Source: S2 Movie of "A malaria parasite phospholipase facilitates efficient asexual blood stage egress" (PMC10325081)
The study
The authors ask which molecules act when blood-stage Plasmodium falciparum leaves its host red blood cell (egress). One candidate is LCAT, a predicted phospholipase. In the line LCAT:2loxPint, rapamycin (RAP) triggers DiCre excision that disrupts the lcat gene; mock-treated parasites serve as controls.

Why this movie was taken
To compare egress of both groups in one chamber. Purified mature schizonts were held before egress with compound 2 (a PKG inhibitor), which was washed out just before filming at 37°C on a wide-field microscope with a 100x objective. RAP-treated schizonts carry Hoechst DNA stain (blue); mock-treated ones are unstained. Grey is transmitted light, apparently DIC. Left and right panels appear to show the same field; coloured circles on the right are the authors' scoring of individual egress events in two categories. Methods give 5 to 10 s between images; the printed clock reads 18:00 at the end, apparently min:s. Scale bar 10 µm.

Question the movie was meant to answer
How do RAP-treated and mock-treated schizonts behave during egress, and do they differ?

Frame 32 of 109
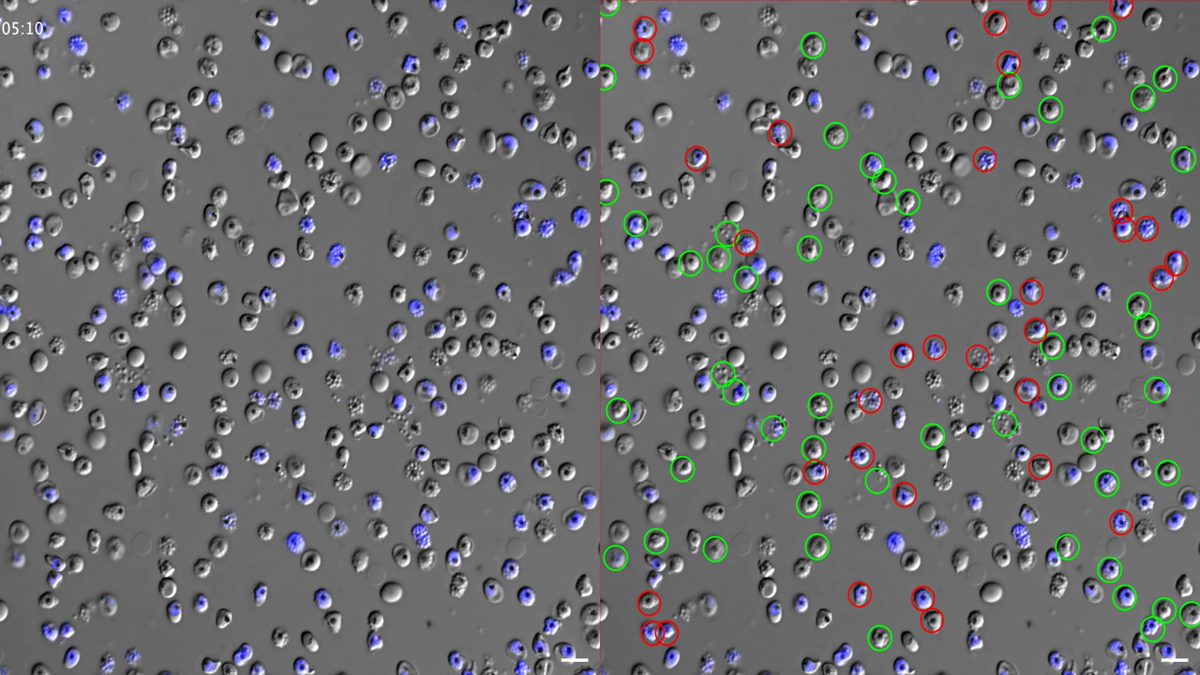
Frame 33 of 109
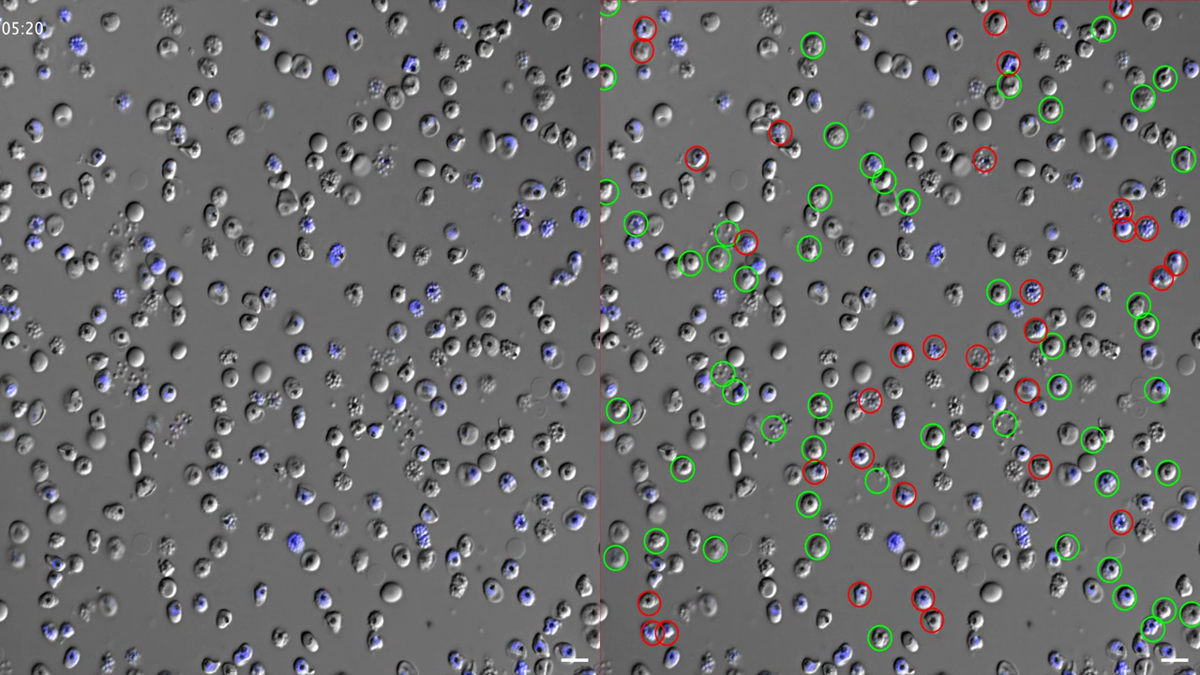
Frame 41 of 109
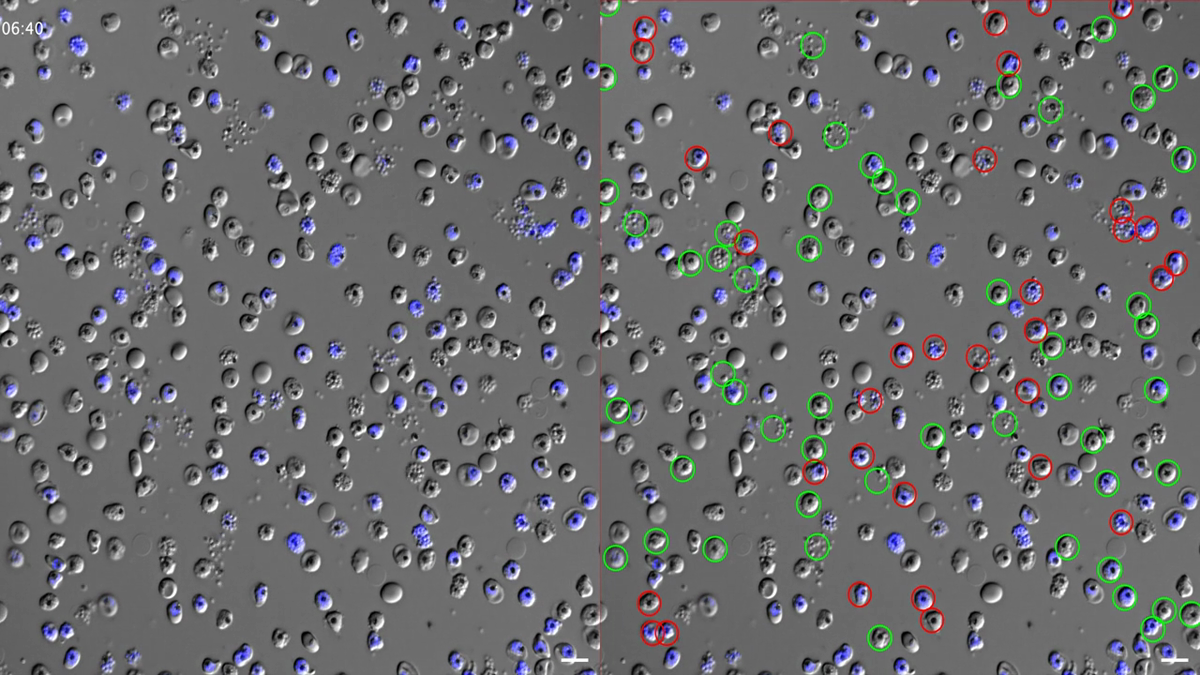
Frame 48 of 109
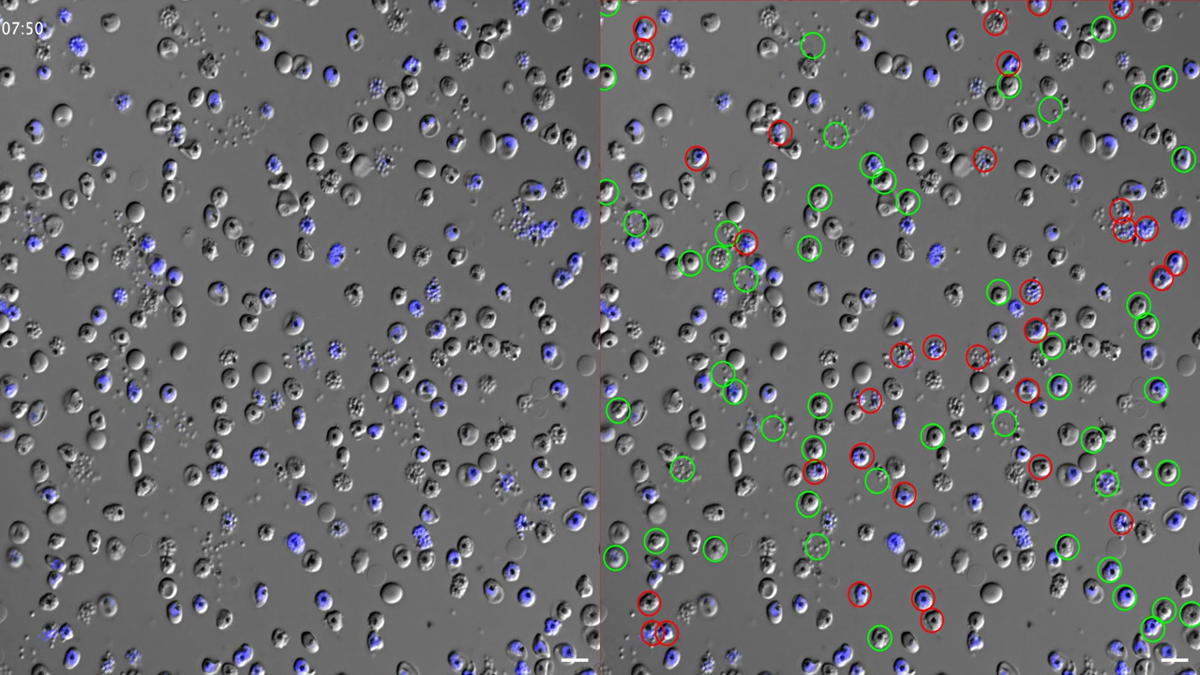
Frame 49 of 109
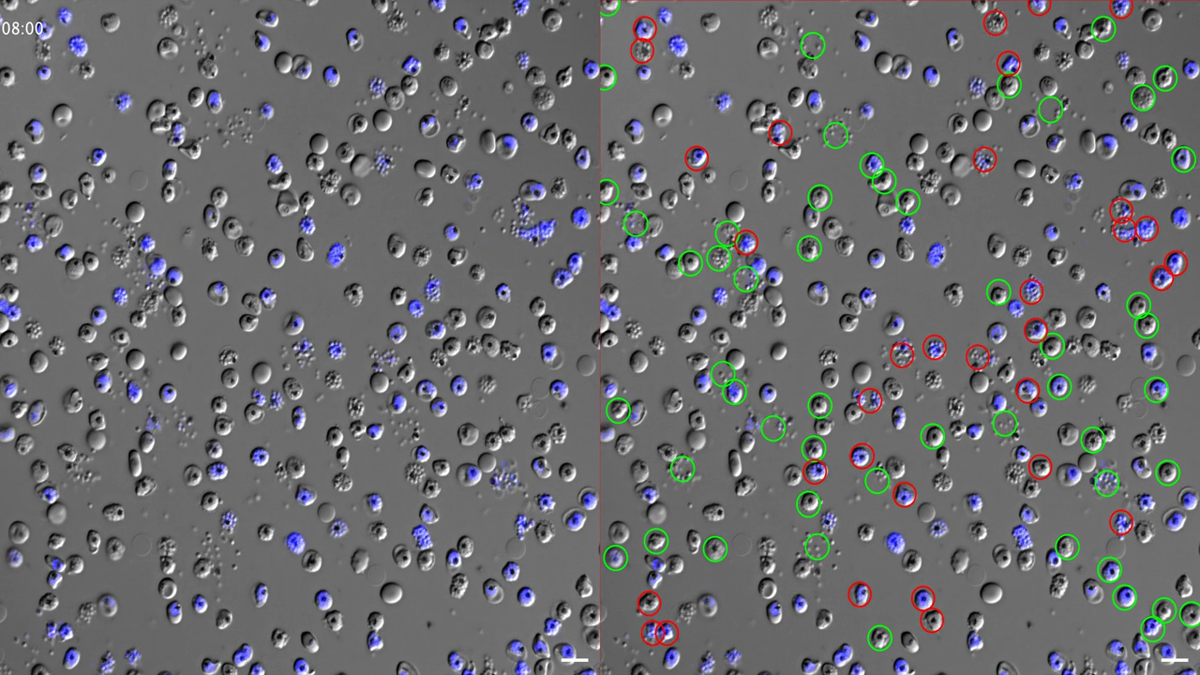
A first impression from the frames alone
Some mutants pause as a rosette and then partly open, unlike those that spill and still clump. This cell keeps its old outline from 05:20 until about 08:10, then widens past it. Others, such as the one that opens at 16:00, pass their outline at once yet remain gathered. Two different failures may lie under one category: late host-membrane rupture, and retention after rupture. Visible merozoites are known to mark PVM rupture (PMC8167364); the state of the host membrane is inferred.

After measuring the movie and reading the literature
Pausing before release happens in normal parasites too
In one field of view, some malaria-infected cells hold their parasites in a tight ball for over a minute before opening, and unmodified controls did this about as often as mutants (10 of 37 against 11 of 36), so the pause itself is not a mutant failure, although here the mutants that paused were the ones that then stayed clumped.

First, what could not be tested. S2 has no membrane marker, stain and genotype are confounded in it, and I scored one field unblinded. With these numbers a modest genotype effect would often be missed (49% power for 50% against 27%).

The observation is real. The stained cell at 430,291 becomes a rosette between frames 32 and 33, holds to frame 49 and bursts at 50, a pause of 170 s. Its outline does not persist: relief collapses and the footprint shrinks from 508 to 426 px at 05:20. Another red cell, 304,494, opens at once at 16:00.

Published work in the same assay equates such loss of relief with vacuole rupture and host-membrane poration. In S1, 15 of 19 followed rosettes sit in an untorn phalloidin shell and four open as the shell folds or tears; in S3, 5 of 8 unstained cells show the same held state. E64 holds cells in such assays, so these movies support the order of events and not their duration. That the target's host membrane is porated but unruptured is therefore inferred.

The pause is not peculiar to mutants. By eye, 11 of 36 stained and 10 of 37 unstained cells pause for 80 s or more (p=0.80). Two automated measures agree: 10 of 27 against 8 of 25, and 11 of 36 against 12 of 39. A reporter study averages 446 s from vacuole rupture to egress, so minutes are ordinary.

Measurements against a simple reading must be stated. Red events pause longer than green by both automated measures (p=0.003, 0.037), though not by eye (p=0.11). Splitting by genotype locates this: stained cells that pause are red in 11 of 11, stained cells that do not in 12 of 25, while pausing unstained cells are red in 0 of 10 by eye. Automated counts are 10 of 10 and 11 of 11 for stained, 2 of 8 and 2 of 12 for unstained. Pausing is thus tied to clumping in mutants and not visibly in controls, but clumping also occurs without a pause. This split was made after seeing the data and uses the authors' own labels, which may overlap with delay.

Two discrete mutant failures are not shown: two-component fits win in green too, and fast and slow red cells end equally dense (p=0.90). The paper reports delays and clumping together, shows both in one cell in Fig 5B and counts only clumping. What remains new is the per-cell crossing, to be tested by blinded scoring across the authors' alternately stained videos.

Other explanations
1. Two discrete mutant failures (late rupture; retention after rupture), as the first reader proposed: 12%. For: both forms exist among red stained cells (11 pause, 10 open in the first frame), with few between. Against: pausing is as frequent in controls; two-component fits win in red (BIC 62 vs 84) and in green (130 vs 143), as the pile-up at zero predicts; final density does not differ between fast and slow red cells (p=0.90).
2. LCAT loss lengthens the pause modestly, as the paper's 'clear delays' says: 30%, compatible with the main reading. For: the paper's seven experiments; wide CI here. Against: 11/36 vs 10/37, and two automated nulls.
3. Pause and clumping linked in mutants only because scoring overlaps (a tight clump looks unopened, or the authors' label used delay): 40% as the source of the link. For: category is their outcome label, and the split was chosen after seeing data. Against: rearrangement timing does not need spreading, and the link is absent in unstained cells (few red).
4. Rosette held by an intact vacuole membrane: 7%. Against: abrupt relief loss and S1 shells.
5. Hoechst or light damage: 8%. Stain and genotype are fully confounded in this movie, so a stain effect cannot be separated; pauses in unstained cells argue against it as the main cause.
6. Image artefact: under 1%.

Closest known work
Nearest: PMC10325081 (source, opened): delays and clumping in LCAT-null reported together, clumping alone counted. Left as new: the pause measured per cell in both genotypes, and its link with clumping in mutants only.
PMC5500368 (SERA5, opened): null merozoites cluster in partly ruptured membranes; DIC loss marks poration. Differs: rupture is early, not paused.
PMC8167364 (SERA6/MSA180, opened): poration without host rupture holds merozoites; permanent there.
PMC13183284 (opened): PVM rupture to egress averaged 446 s (SEM 25, n=74) in a reporter line, so minutes are normal; different marker.
PMC4608996 (MSP1, opened): delayed or defective egress; no per-cell cross found in the passages read.
PMC4364735 (liver-stage phospholipase): abstract only.

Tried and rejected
Texture-density retention failed its positive control (red vs green p=0.44) and was dropped for merozoite-spot counts. Ring timing fails in crowding and mixes delay with spread, so rearrangement timing was added. Mixture fits were rejected as evidence because green gives the same answer. My first conclusion, that pausing and clumping are separable, was narrowed after a check. S1 is no duration census: Methods put E64 in poration assays, bright peaks favour held shells, and some peaks are debris. S3 stained shells were not scored because of bleed-through.

